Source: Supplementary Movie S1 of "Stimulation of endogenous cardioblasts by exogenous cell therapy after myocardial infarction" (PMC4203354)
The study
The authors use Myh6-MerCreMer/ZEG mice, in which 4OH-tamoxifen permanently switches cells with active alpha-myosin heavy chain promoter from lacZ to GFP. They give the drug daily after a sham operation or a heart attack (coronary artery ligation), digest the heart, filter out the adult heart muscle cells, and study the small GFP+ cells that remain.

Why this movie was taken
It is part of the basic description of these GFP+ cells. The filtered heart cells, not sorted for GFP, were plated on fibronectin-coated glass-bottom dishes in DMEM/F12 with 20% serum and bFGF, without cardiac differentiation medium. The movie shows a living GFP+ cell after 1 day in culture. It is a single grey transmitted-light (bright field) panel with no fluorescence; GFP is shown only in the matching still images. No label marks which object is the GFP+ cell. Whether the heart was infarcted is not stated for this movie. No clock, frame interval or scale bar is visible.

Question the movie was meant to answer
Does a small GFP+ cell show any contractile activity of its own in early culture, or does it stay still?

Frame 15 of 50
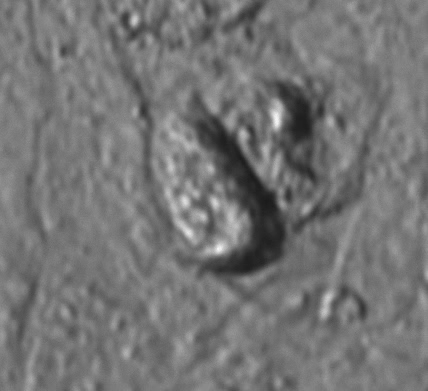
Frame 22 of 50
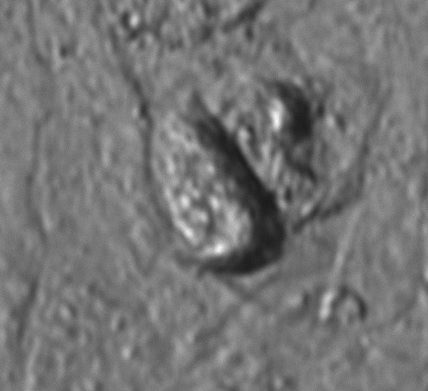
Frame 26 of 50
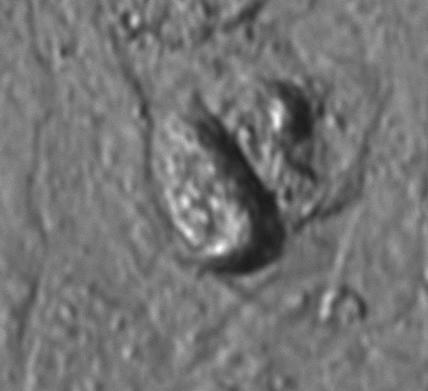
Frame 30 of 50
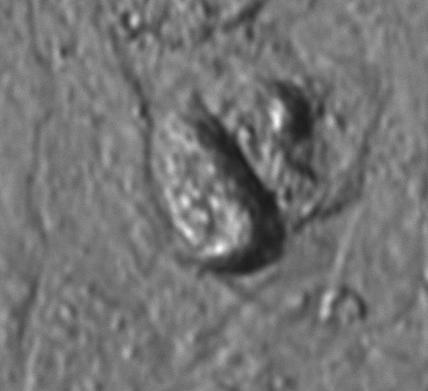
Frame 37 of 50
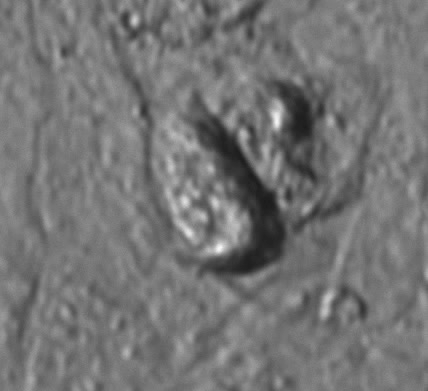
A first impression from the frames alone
One tiny, reversible, inward-converging contraction in a cell otherwise at rest. Seen, per the earlier measurements: at frames 26-29 (one recorded image, repeated) the broad end, narrower end and flanks draw toward the interior by about half a per cent, and by frame 30 they are back. In the contact sheets the change is barely visible, mainly as a slight shift of the ridge and margin at the broad end. Convergence from opposite sides followed by recovery fits a myosin-driven twitch better than drift or crawling. Inference: the cell has some working contractile apparatus after a day without differentiation medium. The caveat is that the event rests on one distinct image and has no repeat here.

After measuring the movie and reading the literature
One small twitch in a labelled heart cell
In the authors' own movie of a "spontaneously contracting" small heart cell, only one of the 15 recorded pictures shows the cell pulled inward, by about half a per cent in length, so the movement is real but it is the published result itself.

The first reader saw one tiny inward movement of the thick elongated cell. It is there: one event, in one of 15 recorded images of one cell. It is also what the authors filmed the cell to show. Its motor is untested, since the recording has no calcium signal, inhibitor, fixed-cell control or clock.

The cell is the GFP+ one: Fig 2A left overlays GFP on it and not on the granular object beside it. The paper also supplies the movie as a 15-image AVI. The 50-frame version only repeats those images, and frames 26-29 are image 9.

With the background aligned, image 9 stands out, and only in the cell. The cell is 0.57% shorter along its length and 0.26% across; the other 14 images give a summed strain of 0.01 +/- 0.07%. Both ends move inward by about 0.4 px and the right flank by 0.2 px, but the left flank hardly moves and there is slight rotation, so "both flanks" is too strong. The next image is back at baseline. The MPEG copy gives the same value, which removes compression as the cause. In image 9 the neighbour, a bead and debris do not converge, so the first reader's own refuting test around debris came out in the finding's favour. Planted contractions were mostly recovered, and blur gave none.

Some measurements speak against a clean story. Bare and debris areas give false strains of up to about -0.65% in other images, a smooth warp leaves 30-67% of the image 9 change unexplained, and images 11-12 are slightly low, so perfect rest is not shown. Tilt or local thickening may accompany the shortening.

The best reading is a brief, weak contraction. A cardiac motor is inferred from what GFP+ cells express as a group; most did not stain for sarcomeric proteins.

Movie S2 does not repeat the inward pattern. Its cell jerks sideways by about 0.4 px in 3 of 20 images while its surroundings stay still. That supports activity in a second cell, not the same shape of contraction.

The paper reports the result: 7 of 66 GFP+ cells contracted weakly within two days, and the legend names this movie. What I did not find in the passages read is that Movie S1 contains a single event of under 1%. This limits what the movie can carry, as it cannot show rhythmic beating, but it is not new biology. Similar small beating cells, usually starting after about three days, are known as atypically shaped cardiomyocytes. Whether this cell is a progenitor or a leftover myocyte was raised in review and not fully excluded.

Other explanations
1. Compression or repeated-frame artefact, <0.01: in 2 of 2 encodings.
2. Stage jolt or drift, about 0.01: background registered, residual normal; neighbour strain +0.03%.
3. Global focus change, about 0.03: background sharpness unchanged (1.009; others 0.998-1.010), residual uncorrelated with the Laplacian (-0.05), blur gives no convergence. Uniform blur is only a rough stand-in for defocus. Local tilt or lift of the cell is not excluded.
4. Passive pull by something out of view, or a non-sarcomeric cortical jerk, about 0.1: no visible neighbour moves, but no inhibitor or clock closes it.
5. Identity, a separate matter that does not compete with contraction: a leftover small or damaged cardiomyocyte. A reviewer raised it; the authors "cannot 100% rule out" it and list labelled myocytes as a limitation, arguing from small cell area. The movie cannot decide.

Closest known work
Nearest: PMC4203354 (opened), the source: same cell, same conclusion. Left over as new: only the count (1 of 15 images) and the amplitude.
PMC9313223 (opened, passages): review of atypically shaped cardiomyocytes. Same: small (about 10 micrometre), initially spherical cells from the myocyte-removed fraction of mouse hearts, beating spontaneously. Differs: classed as a cardiomyocyte subpopulation or immature cardiomyocytes, beating a few days after plating.
PMC5264617 (opened, passages): same cell type, beating after 3 days, with movies; no alpha-MHC lineage label in the passages read.
PMC6619826 (abstract opening only): immature HSA+ cardiomyocytes persist in adult mouse heart and expand after ischaemia; contraction not checked.

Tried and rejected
Raw frame differencing: dominated by the repeat pattern. A second contraction in S1: not found; images 11-12 reach about -0.15%, too small to call. Inward strain in Movie S2: absent; images 3 and 14 read +0.37 and +0.32%, i.e. expansion. Scan-band jump: image 9 motion spans the whole cell, with opposite vertical signs at top and bottom. Noise level from empty windows: depends on texture and window size, minimum -0.23% with large windows but -0.60% with small ones, so the fair comparison is the same cell across images and off-cell windows within image 9. Beat rate: no clock.

